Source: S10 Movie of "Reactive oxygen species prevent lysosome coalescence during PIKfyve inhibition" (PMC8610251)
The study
The authors treat cultured cells with different agents used to raise reactive oxygen species (ROS) and test how these affect lysosome size, number, movement, fusion and fission, with or without blocking the lipid kinase PIKfyve.

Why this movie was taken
It is one of a set comparing lysosome movement in human RPE cells given vehicle, one of several ROS agents, or the microtubule-depolymerizing drug nocodazole. Here the cells received 10 µM CDNB, a thiol inhibitor, for 30 min; the caption lists no PIKfyve blocker. Lysosomes (the authors' term also covers late endosomes and endolysosomes) were loaded with Lucifer yellow, a fluid-phase dye, shown in greyscale. Single panel, one mid-cell plane by live spinning disc confocal, one image about every 8 s for about 6 min (printed clock 0:00:00 to 0:06:03). Scale bar 10 µm. Thin lines overlie the image; they are probably tracks from the Imaris software used to measure movement, but the caption does not say so.

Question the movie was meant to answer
How do lysosomes move in RPE cells treated with CDNB, in speed, path length and displacement?

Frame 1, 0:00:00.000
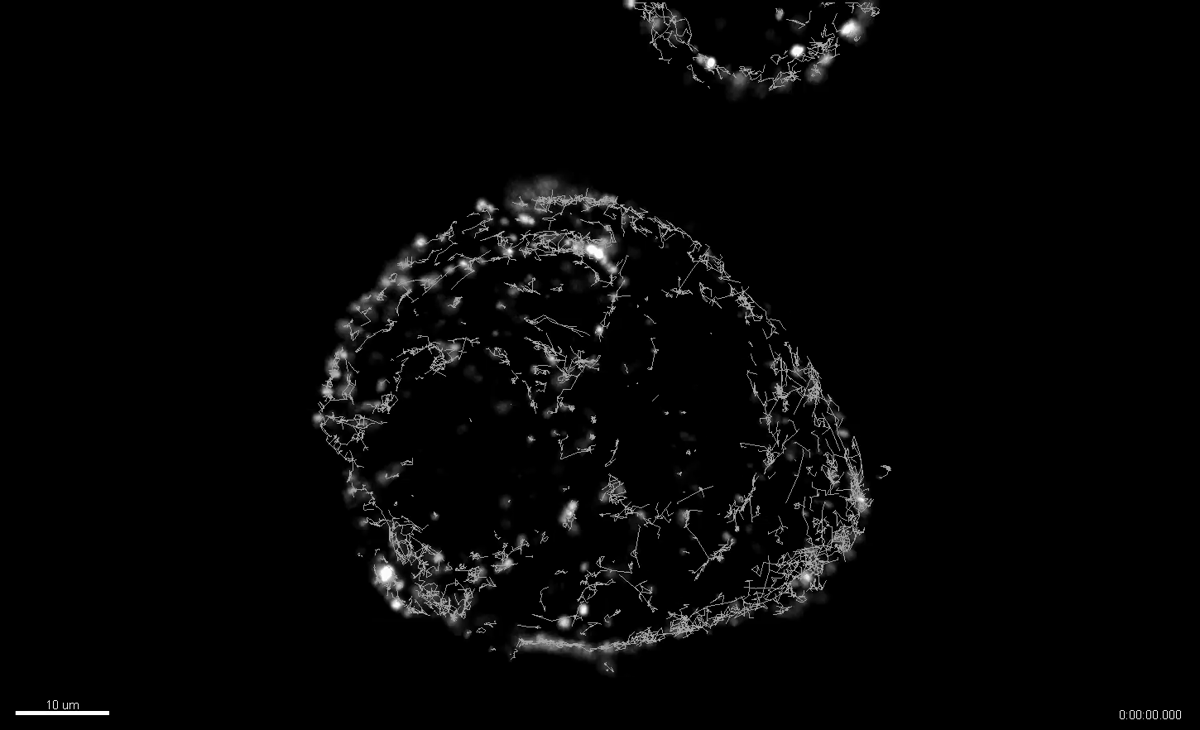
Human RPE cells have endocytosed Lucifer yellow, and the dye has collected in their lysosomes, so each bright spot is a lysosome or late endosome, or several too close to resolve. In mammalian cells generally, kinesins carry these organelles outward along microtubules and dynein carries them inward, giving short directed runs broken by pauses and confined jiggling. That traffic brings lysosomes together to fuse, while fission, which depends partly on PIKfyve's lipid product, keeps them small and numerous. CDNB attacks thiols: it depletes glutathione and inhibits thioredoxin reductase, which raises ROS. The test is whether motor-driven transport persists under that stress.

After 30 min in CDNB, the main cell still holds many separate, mostly small lysosomes. They crowd along its margin, with a few much brighter bodies that may be larger lysosomes or clusters. The interior is sparser: two nearly empty areas flank a central strip of lysosomes, and one or both are probably nucleus, though nothing labels it. A neighbouring cell, only partly in view, also has its lysosomes near the edge. The peripheral bias could reflect outward transport or simply a rounded cell cut at mid-height; without a control it cannot be credited to CDNB.

The lines already present at time zero probably summarise the whole recording. They include compact tangles and some longer, straighter segments, suggesting mixed confined and directed movement, which later frames must confirm.

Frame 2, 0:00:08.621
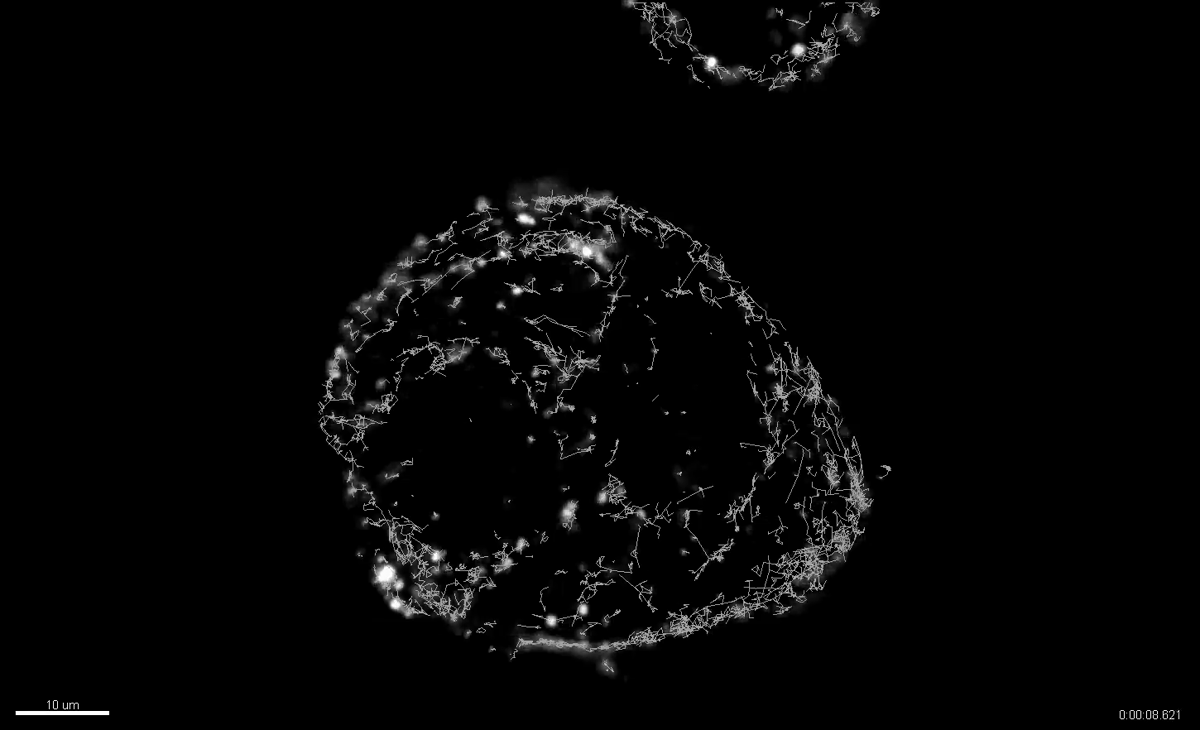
Lysosome transport is still running in the CDNB-treated cell, but unevenly from one organelle to the next. Near the lower margin, one of two neighbouring bright lysosomes shifts about 1.3 µm, roughly parallel to the cell edge and along a drawn path, while its partner stays put. That averages about 0.15 µm/s. Because only one of the pair moved, whole-cell drift cannot explain it; a motor-driven run along a microtubule is likely, though a single step cannot prove direction or motor.

The large bright bodies at the lower-left margin barely move, perhaps because they are tethered, clustered or simply bulky. Elsewhere, lysosomes brighten in the upper interior while others fade there, along the left margin and in the neighbouring cell. These probably moved into or out of the thin optical plane, or the focus shifted slightly, so they are not evidence of fusion, fission or dye loss.

The lines are essentially unchanged, supporting the view that they summarise the whole recording.

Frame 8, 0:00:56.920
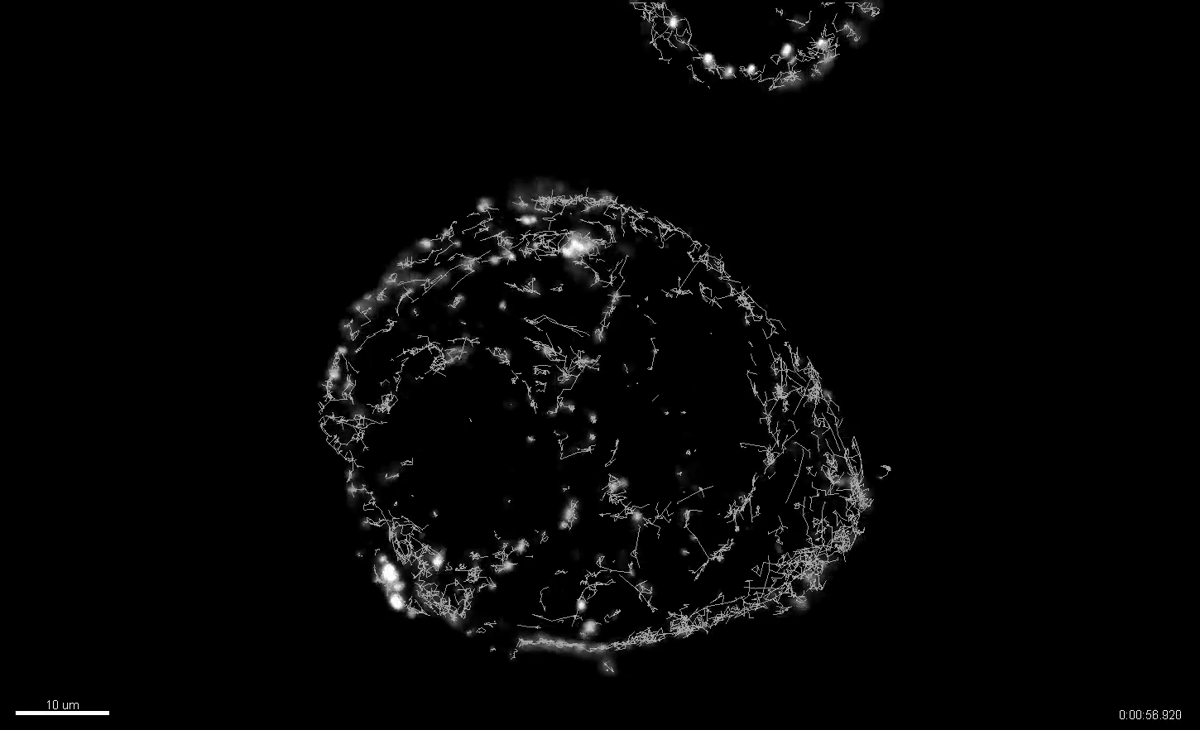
Lysosomes in the CDNB-treated cell keep switching between directed travel and near-arrest. The moving lysosome at the lower margin goes about another 2.2 µm away from its partner in 8 s (near 0.27 µm/s), dimming as it goes, which strengthens the case for a motor-driven run. Its fate is then unclear: at 25 s a dim lysosome sits about 1 µm back along the path, while a much brighter one has appeared about 2 µm beyond. The dim one is the likelier match, so the run probably ended in a small step back; both are lost by 41 s, probably by leaving the plane. The partner is not fixed either, shifting about 1.5 µm between 17 and 25 s and most of 1 µm back. Another lysosome appears beside it from 41 s.

The bright body near the upper margin behaves like a cluster: two units stand about 2.5 µm apart at 33 s, about 2 µm apart over the next 16 s, and are close together by 57 s. That fits lysosomes gathering or touching briefly, but shared brightness does not prove fusion or fission. The lower-left cluster only rearranges locally, as expected for tethered or crowded organelles.

In the neighbouring cell, several more lysosomes become distinct along the edge, most simply by entering the plane, by transport or slight focus change.

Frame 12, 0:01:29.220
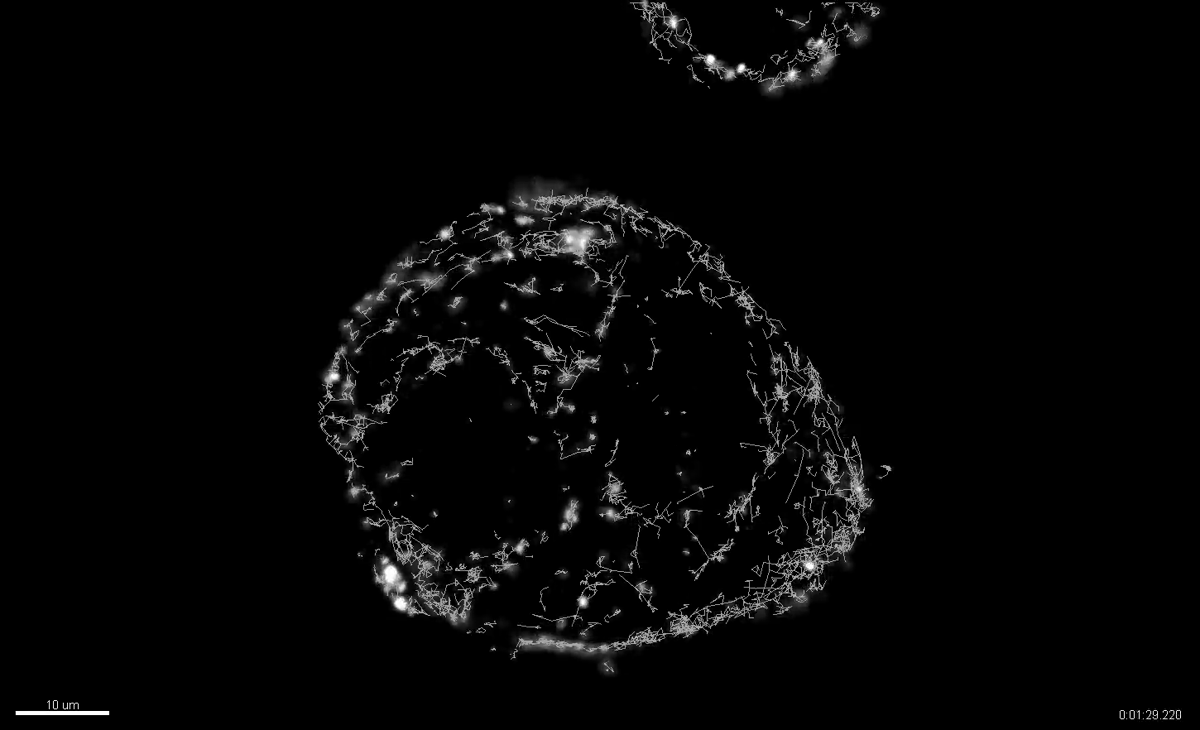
Lysosome transport in the CDNB-treated cell continues at several tempos. Along the upper-left margin, one lysosome advances steadily, about 2-2.5 µm parallel to the cell edge in 32 s (roughly 0.07 µm/s). Its consistent direction suggests motors working against frequent pauses, drag or tethering. In contrast, the lysosome near the stationary one at the lower margin moves out about 1.4 µm in 16 s, returns about 1.6 µm in the next 8 s, then is lost, adding path length but little net displacement.

In the interior, one spot disappears and another appears nearly 3 µm away between the last two images. If they are the same lysosome, that is a run of about 0.35 µm/s, but one organelle could have left the plane as another entered. The abrupt brightening at the lower-right margin is similarly ambiguous.

The upper cluster loosens into several units, showing that its members can rearrange without proving fission, while the lower-left cluster stays put. In the neighbouring cell, one lysosome shifts about 1 µm along the edge beside a stationary one, so uneven mobility is not confined to the main cell.

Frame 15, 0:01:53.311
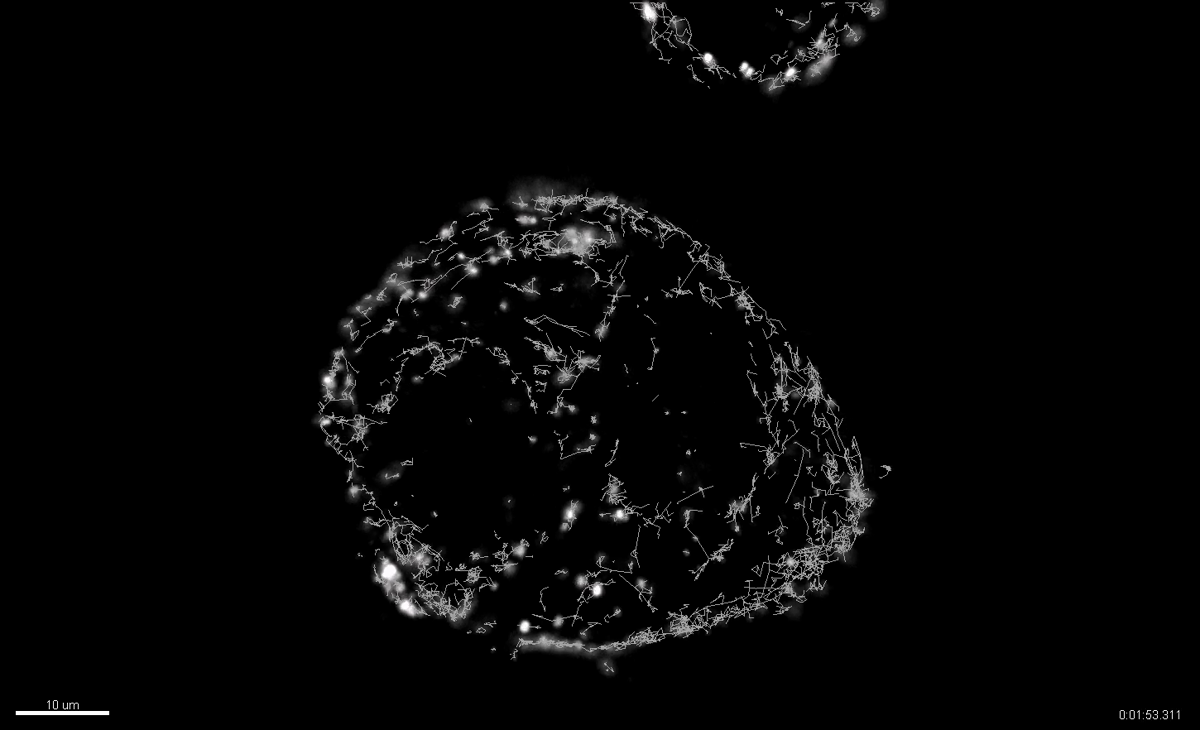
Lysosomes in the CDNB-treated cell are still making short runs between stalls, in an interior still rich in separate organelles. The lysosome that had brightened at the lower-right margin shifts about 1.4 µm inward in 8 s (roughly 0.18 µm/s), then is lost. This matches the pace of the first lower-margin step and supports motor transport, probably followed by exit from the plane. By contrast, a bright lysosome along the upper-left margin, probably the one that crept forward before, now hardly moves, as if paused or tethered.

In the lower interior, the bright lysosome shifts about 1.4 µm and dims, and two spots stand nearby by the end. A lysosome to their upper right brightens almost in place, and another appears at the lower margin, then shifts about 0.7 µm. Vertical movement explains these brightness changes without fission or new dye uptake.

The lower-left cluster remains anchored. In the neighbouring cell, two lysosomes about 1.5 µm apart at 1:37 read as one faint-edged spot at 1:45 and as a touching pair at 1:53. Because two were already there, approach or a brief change of depth explains the pair better than fission.

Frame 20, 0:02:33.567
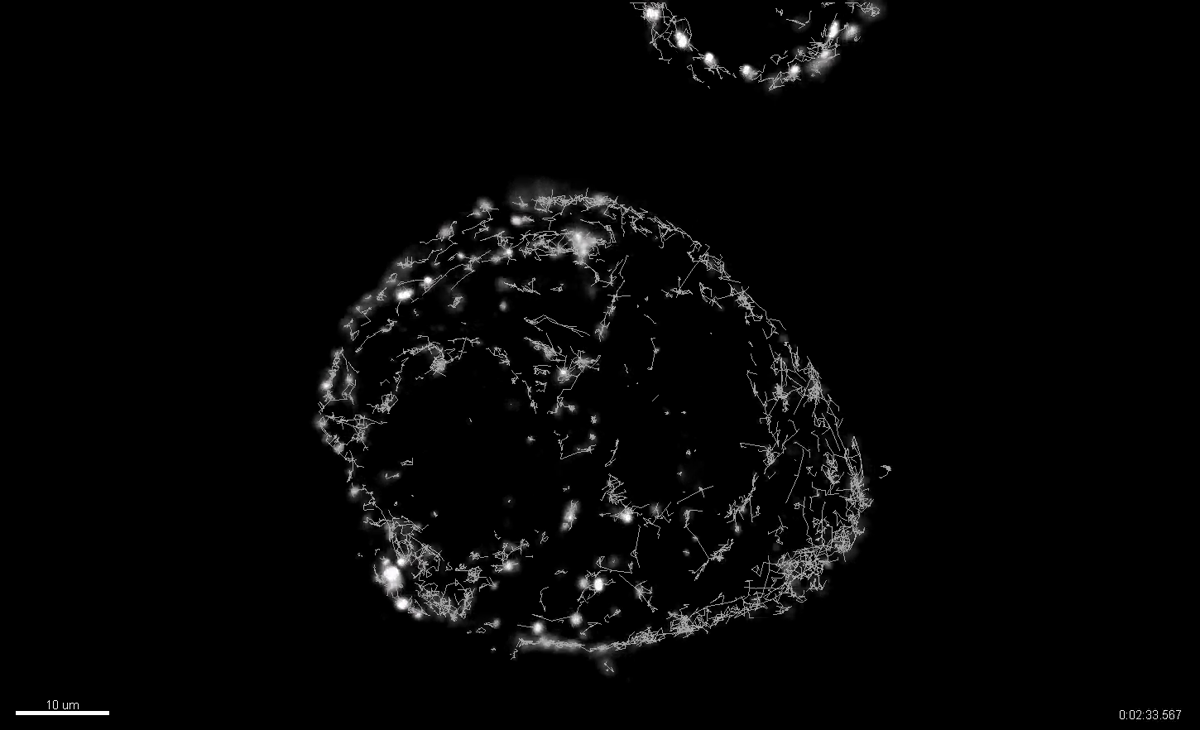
Individual lysosomes in the CDNB-treated cell reverse direction, which explains how a long path can yield little displacement. In the lower interior, a bright lysosome moves about 1.5 µm toward the lower margin by 2:09, then about 2 µm back by 2:25, ending within roughly 1 µm of its start. It probably alternates between opposing motors or recoils from a tether. Nearby, the lysosome at the lower margin creeps about 1.5 µm along the edge in 32 s, nearer 0.05 µm/s. Farther along that edge another apparently hops about 2.4 µm in 8 s (0.3 µm/s), if the spots at 2:01 and 2:09 are the same lysosome.

Along the upper-left margin, a bright compact body appears at 2:17 and persists near another lysosome. Arrival in the plane or clustering explains it as well as fusion does. A lower-interior spot fades, then one reappears almost in place, perhaps the same lysosome returning to focus.

In the neighbouring cell, the close pair draws together, still lobed at 2:17, reads as one at 2:25, and looks lobed again at 2:33, which favours transient contact over completed fusion. The lower-left cluster's largest body stays anchored, but a small body beside it can no longer be told apart from 2:17, through contact, fusion or a change of depth.

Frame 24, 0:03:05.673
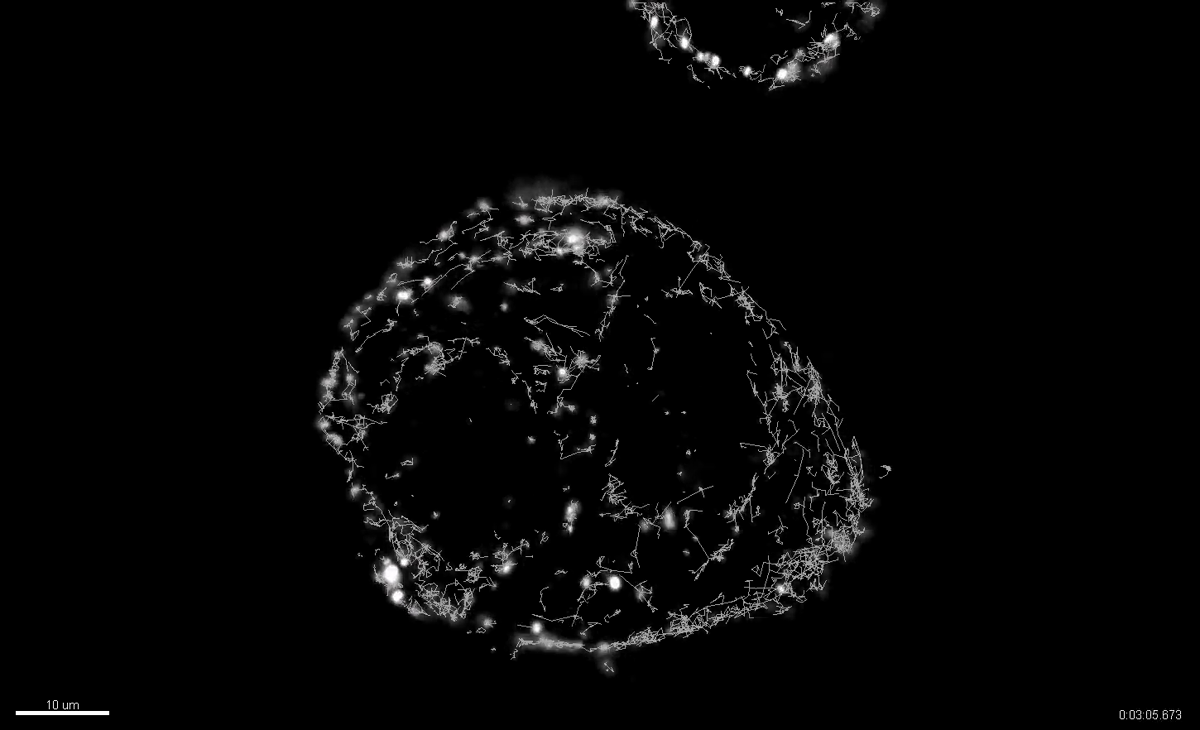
Run-then-stall transport now appears most clearly in the CDNB-treated cell. In the lower interior, one lysosome, probably the same throughout, travels about 3.4 µm toward the cell's far side in 16 s (near 0.2 µm/s), then slows and covers only about 1 µm more. This pace matches the earlier runs and suggests a motor carrying cargo, then pausing or meeting drag. It meets a dimmer lysosome lying ahead, looks lobed at 2:49, and leaves a dim body about 2 µm behind it from 2:57. Passing that lysosome explains this as well as fission does.

Nearer the lower margin, a bright lysosome pulls about 1.8 µm from a stationary companion, decelerating as it goes. The lysosome that had crept along that margin is now parked, shifting under 0.3 µm in 32 s, while the one that had apparently hopped farther along the edge vanishes by 2:57, probably leaving the plane.

In the lower-left cluster, a smaller body creeps roughly 1 µm toward the largest one, which stays put, but they remain distinct.

In the neighbouring cell, the pair that had read as one spot stands about 1.5 µm apart by 2:41, so its contact was reversible. Another lysosome moves along the edge to near its neighbour by 2:49 without evidence of fusion.

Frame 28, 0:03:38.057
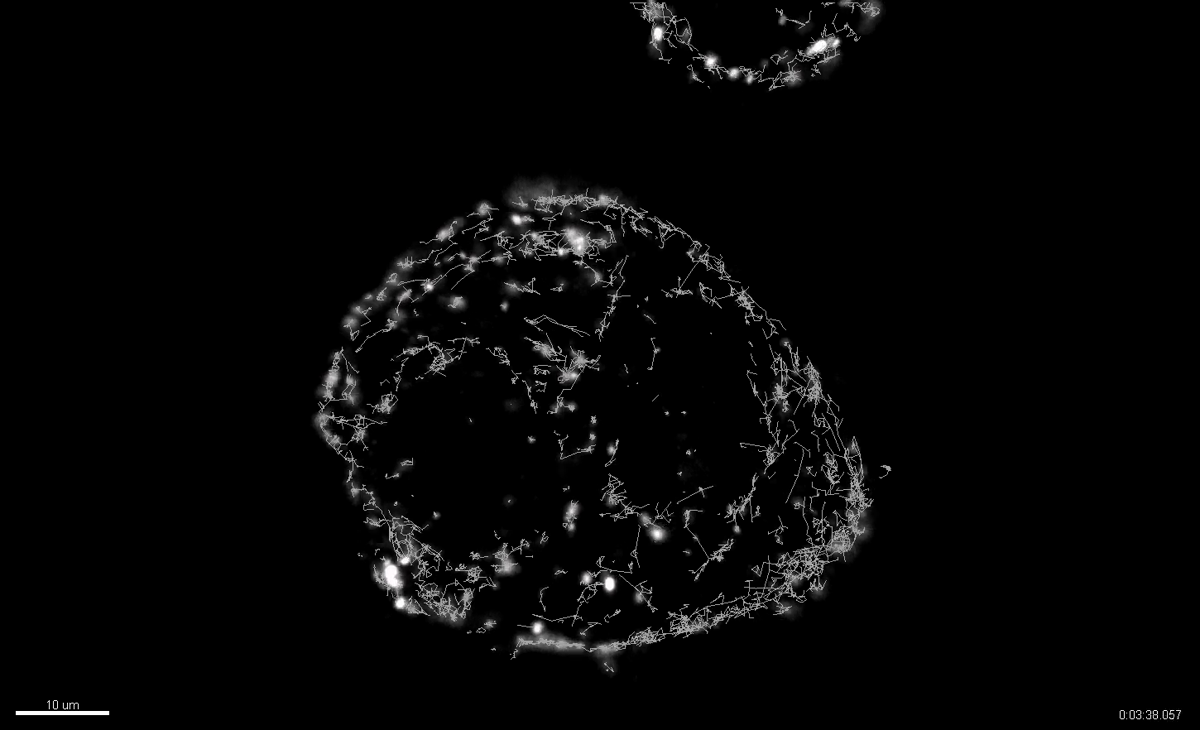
Lysosomes in the CDNB-treated cell stall and then restart on a new heading. In the lower interior, the lysosome that had probably just finished the 3.4 µm run barely moves until 3:21, then travels about 2.2 µm in 16 s, first near 0.2 µm/s and then more slowly. It heads partly back and partly toward the lower margin, so it does not simply retrace its path; a switch to another microtubule or to an opposing motor is likelier than recoil along a single tether. The bright lysosome near the lower margin also drifts about 0.7 µm back toward its companion.

In the neighbouring cell, several lysosomes line up along the edge at 3:13 and form a tight bright pair by 3:21. One may have travelled nearly 5 µm (about 0.3 µm/s) to get there, but closely spaced spots make its identity uncertain. The pair still looks lobed at the end, suggesting docking or crowding rather than completed fusion.

In the lower-left cluster, the largest body elongates and looks lobed, perhaps several lysosomes in contact, while the lowest body shifts just under 1 µm away. Fading interior and upper-left lysosomes probably left the plane.

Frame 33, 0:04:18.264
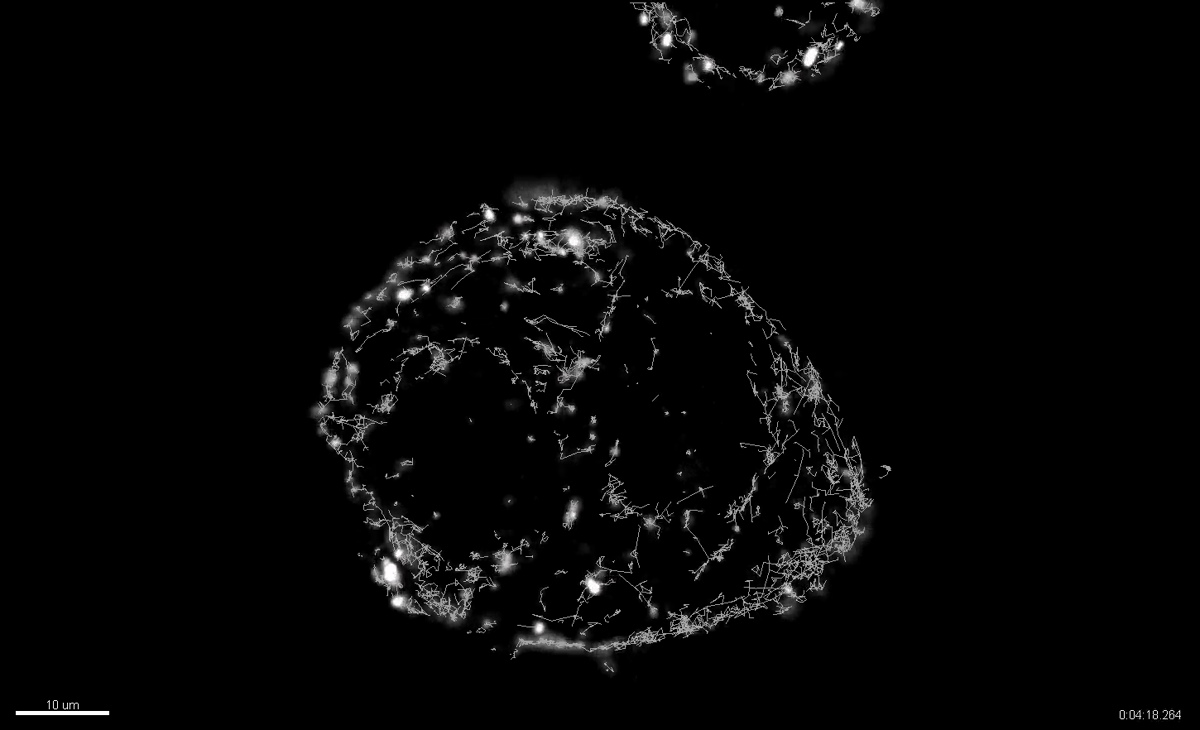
Lysosomes in the CDNB-treated cell keep meeting and parting without clear evidence of fusion. Near the lower margin, the bright lysosome that had pulled away from its companion barely moves until about 3:54, then shifts back, about 1 µm in the next 8 s and about 1.7 µm in all. The two touch or overlap as one lobed body from 4:02. Opposing motors or an elastic link between them could draw it back; the lobes suggest contact, although fusion could be starting.

A dimmer lysosome that had stalled to one side of them restarts along a drawn path after 3:46, covering about 2.5 µm in 16 s (near 0.2 µm/s, then slower) before stopping, another run-then-stall. The lower-interior lysosome moves about 1 µm further toward the lower margin by 3:46, pauses, then is lost by 4:10, probably by leaving the plane.

In the neighbouring cell, the bright pair loosens: its larger body slides about 1.6 µm along the edge, leaving a smaller spot about 3.5 µm behind. This favours reversible docking over completed fusion.

A lysosome brightening at the upper-left margin by 4:10 probably entered the plane. The lower-left cluster stays nearly fixed, so mobility remains uneven.

